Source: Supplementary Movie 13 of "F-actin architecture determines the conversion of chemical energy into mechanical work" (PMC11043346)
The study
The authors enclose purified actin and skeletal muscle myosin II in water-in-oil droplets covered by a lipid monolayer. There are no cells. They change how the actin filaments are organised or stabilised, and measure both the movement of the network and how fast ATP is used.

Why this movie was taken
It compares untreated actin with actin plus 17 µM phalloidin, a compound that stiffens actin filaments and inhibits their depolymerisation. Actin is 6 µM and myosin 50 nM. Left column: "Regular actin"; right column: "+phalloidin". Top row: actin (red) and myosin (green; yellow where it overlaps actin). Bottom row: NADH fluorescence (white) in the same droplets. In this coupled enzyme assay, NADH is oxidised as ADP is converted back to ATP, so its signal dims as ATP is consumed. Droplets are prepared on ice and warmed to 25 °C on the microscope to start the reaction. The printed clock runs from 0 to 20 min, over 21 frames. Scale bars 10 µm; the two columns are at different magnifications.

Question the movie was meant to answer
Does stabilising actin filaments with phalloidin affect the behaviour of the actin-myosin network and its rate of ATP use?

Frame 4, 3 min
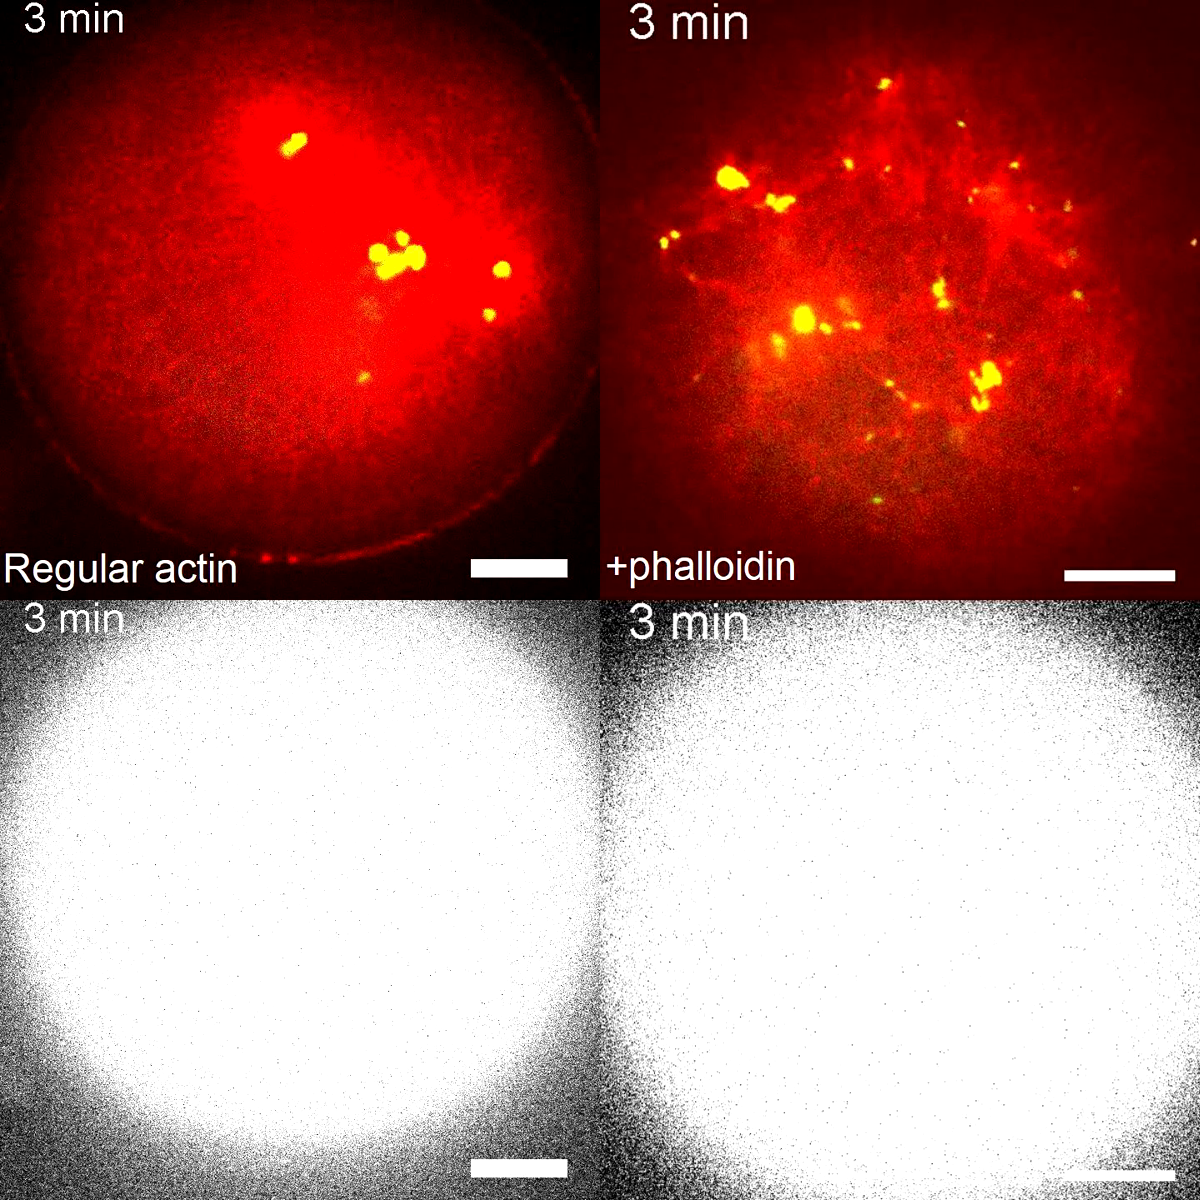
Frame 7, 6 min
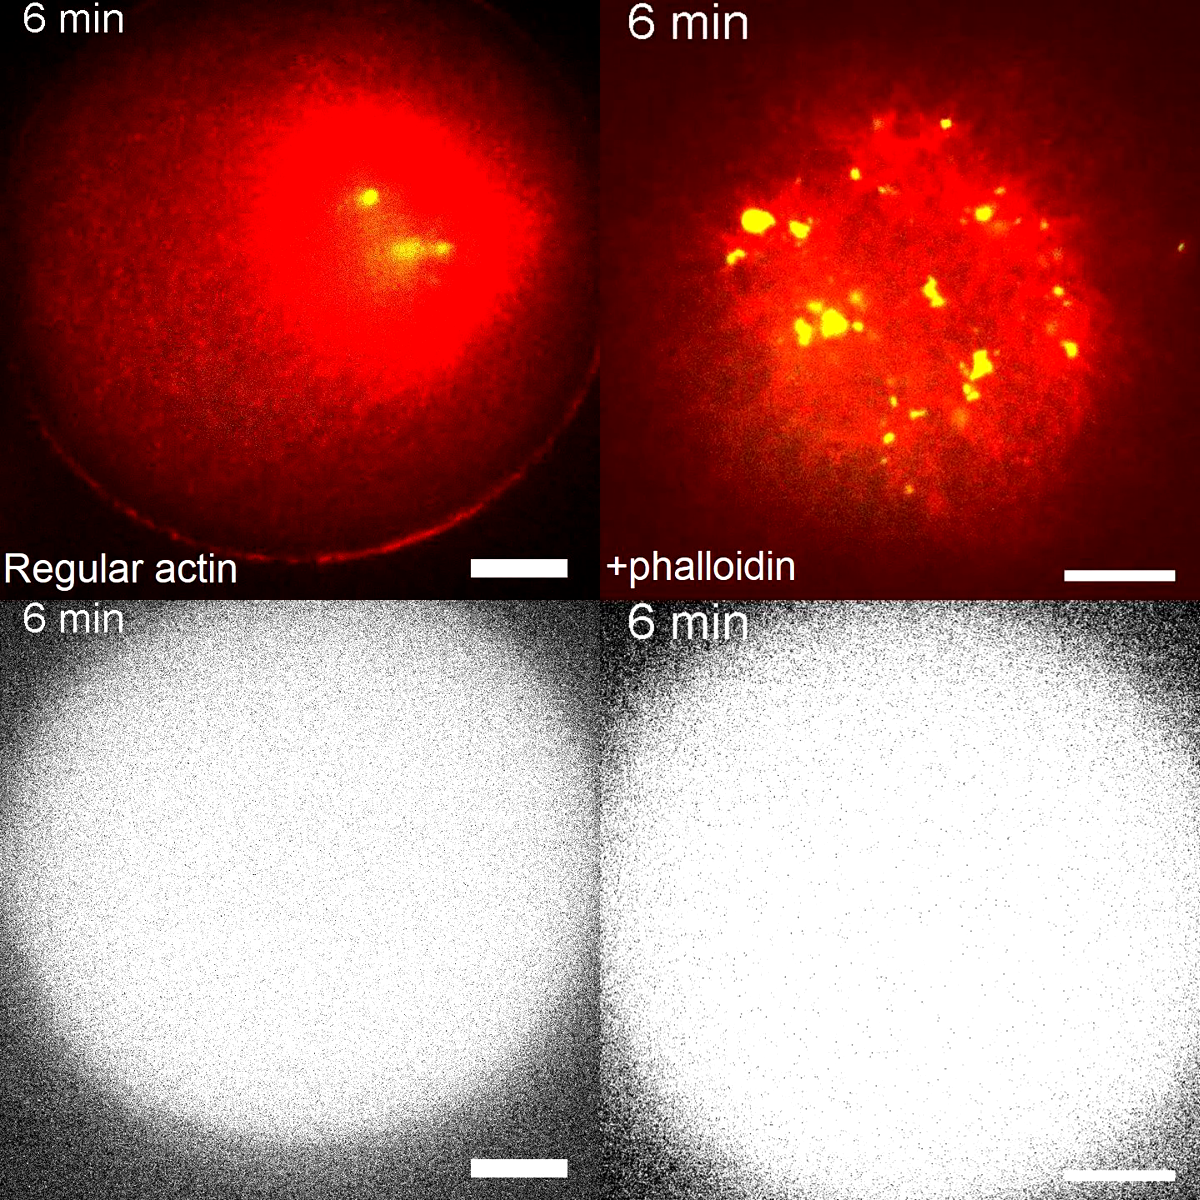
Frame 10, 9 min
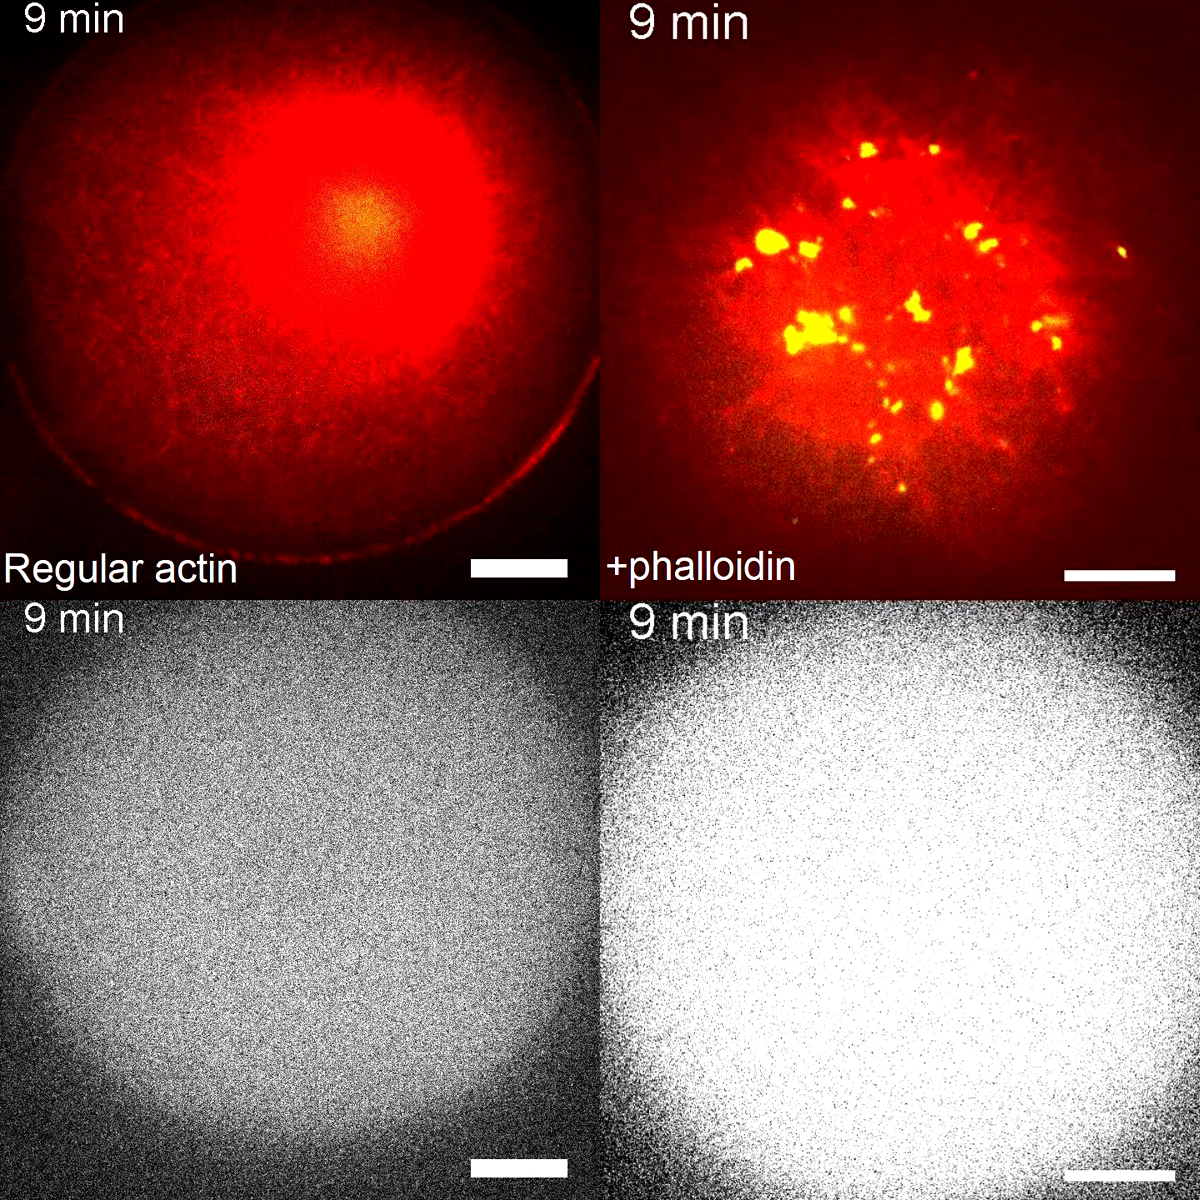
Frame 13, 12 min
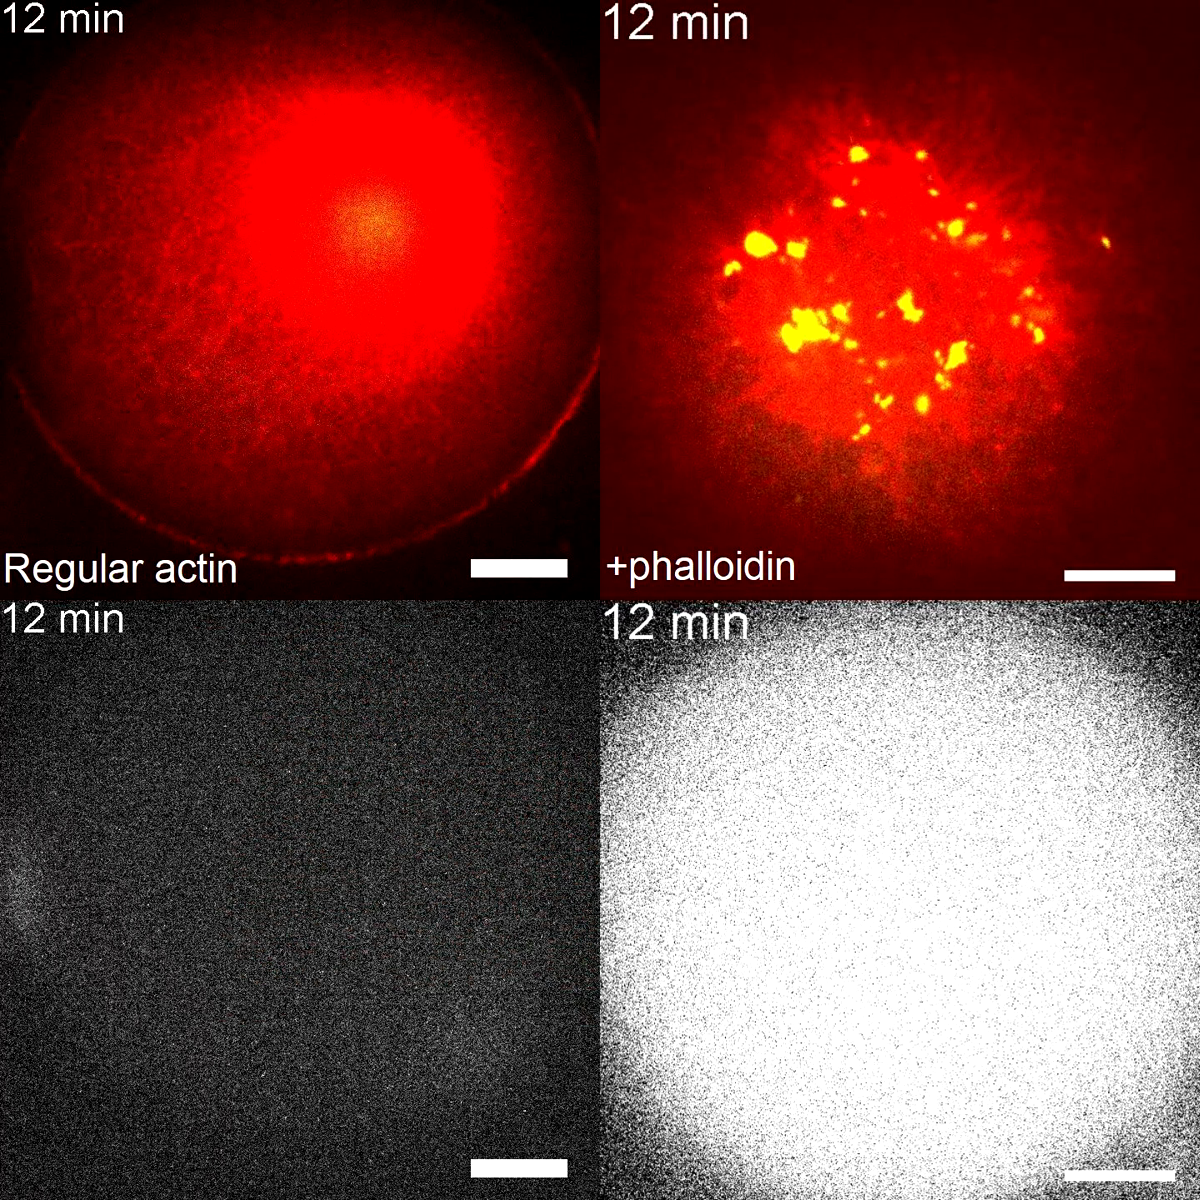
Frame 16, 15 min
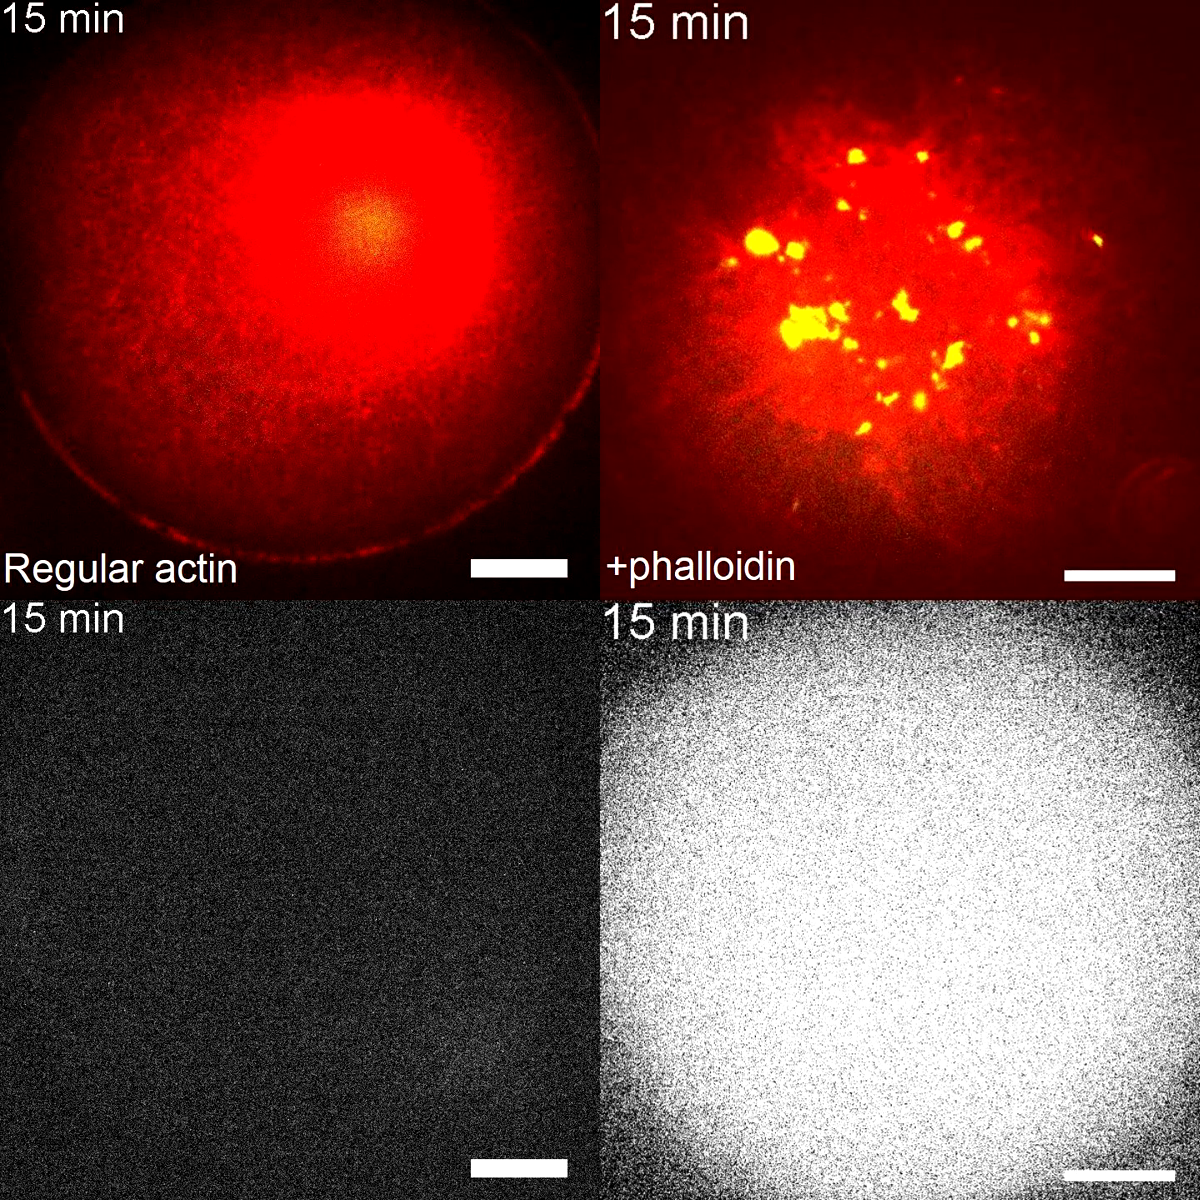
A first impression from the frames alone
NADH loss keeps a nearly constant pace after network convergence ends, then stops sharply. Seen: untreated NADH leaves saturation by about 6 min and dims by similar steps each minute to 12 min, reaching background by 13 min. Foci have converged and the actin cloud has rounded by 7-8 min, yet the NADH decline shows no matching bend. Established: in a coupled assay, a linear fall with a sharp end fits a consumption rate independent of remaining NADH. Inference: the fuel cost here is not set by large-scale movement. Myosin cycling in a compacted mass, or actin turnover within a steady-looking cloud, could carry it. Saturation hides 0-5 min, so the rate during contraction is unknown.

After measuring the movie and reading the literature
Fuel use stays steady after the gel settles
In two of three untreated droplets of purified actin and muscle myosin, fuel use stayed near-constant for about four to six minutes after the network had mostly gathered, until the indicator ran out, as expected if motors keep cycling with or without large-scale movement; the third droplet could not test this.

The tests that would show cause are missing: nothing was added after settling, filament turnover was not measured, and the early NADH signal is clipped. One of three independent untreated droplets also fails to show the effect. With those limits, does fuel use drop once an actin network has finished gathering? In two of three droplets it does not drop noticeably, and the likely reason is ordinary.

In this droplet NADH is clipped to white until about 7 min. Corrected for clipping, it falls 42.6 +/- 0.4 units per minute from 8 to 12 min and 41.6 +/- 1.8 from 5 to 8 min, then reaches background by 13 min. The proportional loss climbs every minute, so this is a constant rate rather than a decay. By 8 min frame-to-frame actin change has fallen from 129 to about 20 and unevenness has levelled, though the cloud still grows slowly. The reader's equal steps from 6 min are partly a clipping effect.

Movies 1, 3 and 12 reuse this droplet. Movie 4's independent droplet settles by about 6.5 min and holds 27.0 then 26.9 units per minute to 13 min. Movie 2's slows from 28.9 to 23.9 while still condensing, so it cannot test the claim and does not show the sharp end. Light outside the main droplet also hints at a faster early rate. A modest slowdown is therefore open; a large one is unlikely in two droplets.

One gelsolin droplet that never gathers also consumes fast and ends abruptly, so neither fast use nor an abrupt end requires gathering. Its slope is not perfectly constant, nor is cofilin's, so slope changes of this size need not reflect gathering.

The simplest account is that myosin cycles on actin at steady activity while ATP is regenerated. The paper's controls tie most consumption to actin-activated myosin. Coupling enzymes are unlikely to limit, since rates scale with myosin and rise with gelsolin. Actin alone uses about 3-4 µM/min, far too little to pay the bill. The reader's view that large-scale movement does not set the cost is supported in two droplets; direct payment by actin turnover is not. An indirect role of turnover, and flow within the cloud, are untested.

The nearest work is the source paper, which plots straight NADH falls and declining power separately and reports fast ATP use without contraction. Only the comparison within a droplet over time is left as new. The pictured droplet also empties faster than the plotted untreated mean.

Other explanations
1. Coupling enzymes cap the rate (about 3%). For: would give a straight line. Against: rates scale with myosin, about 13, 28 and 53 µM/min, one droplet near 105; gelsolin raises the rate further; nominal PK 10 U/mL is about 10 mM/min against about 0.05 used. Not tested here with an ADP load.
2. Actin turnover itself carries the cost (about 3%). Against: actin alone, severed or not, uses about 3-4 µM/min median; at one ATP per subunit, about 45 µM/min would need all 6 µM actin to turn over every 8 s (arithmetic). An indirect role, relieving load on myosin, is the authors' own proposal from phalloidin and is untested here.
3. Gathering has not fully ended and steady internal flow does the work (about 25%, can coexist with the best explanation). For: slow cloud growth; the paper's mean power is not zero at 20 min. Against: no net inward motion found, but the measurement is floor-limited.
4. Rate does fall modestly at settling, hidden by clipping (about 20%, can coexist). For: outside glow and Movie 2's slowing. Against: -41.6 versus -42.6 across settling here, and a steady slope in Movie 4; the early values are model-dependent.
5. Display artefact for the 8-12 min segment (about 5%). Clipping explains only the earlier curve; a nonlinear display is not calibrated.
6. Photobleaching (under 2%): NADH-only control is flat over 20 min, after the authors' bleaching correction.

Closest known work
Nearest: PMC11043346 (source, opened). Same droplet and assay; straight NADH fall and declining power plotted separately; high ATP use without contraction reported for gelsolin and branched networks. Left as new: only the within-droplet comparison in time, in 2 of 3 droplets.
PMC6251913 (opened): same group; dissipation in actomyosin is highest in the non-contractile state and lower in the contractile state. Same theme; energy estimated from filament bending, no NADH trace in the passages read.
PMC10418673 (opened): muscle spends ATP isometrically, and frog muscle about four times more at maximum power. Same: cost without shortening. Differs: strong load dependence, which is not evident here.
PMC13228258 (abstract opening only): ATP gradients persist in assembled kinesin asters. PMC5757993 (abstract opening only): modelled turnover and dissipation.

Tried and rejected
First-order decay: rejected. PIV for residual flow: floor-limited in the untreated droplet, though it sees the phalloidin network slow from about 6 to 2 px/frame. Texture persistence as a test of hidden turnover: flat with lag, probably a fixed pattern, unusable. Outside glow as an unclipped record: only a bracket. Phalloidin half as a rate-versus-motion control: 27% of central pixels still clipped at 20 min. A scan of fixed half-saturation constants crashed and is unused. My earlier statement that gelsolin shows 'the same straight fall' is withdrawn: its slope rises somewhat before an abrupt end. My earlier description of Movie 2 as consistent is also narrowed: it slows.

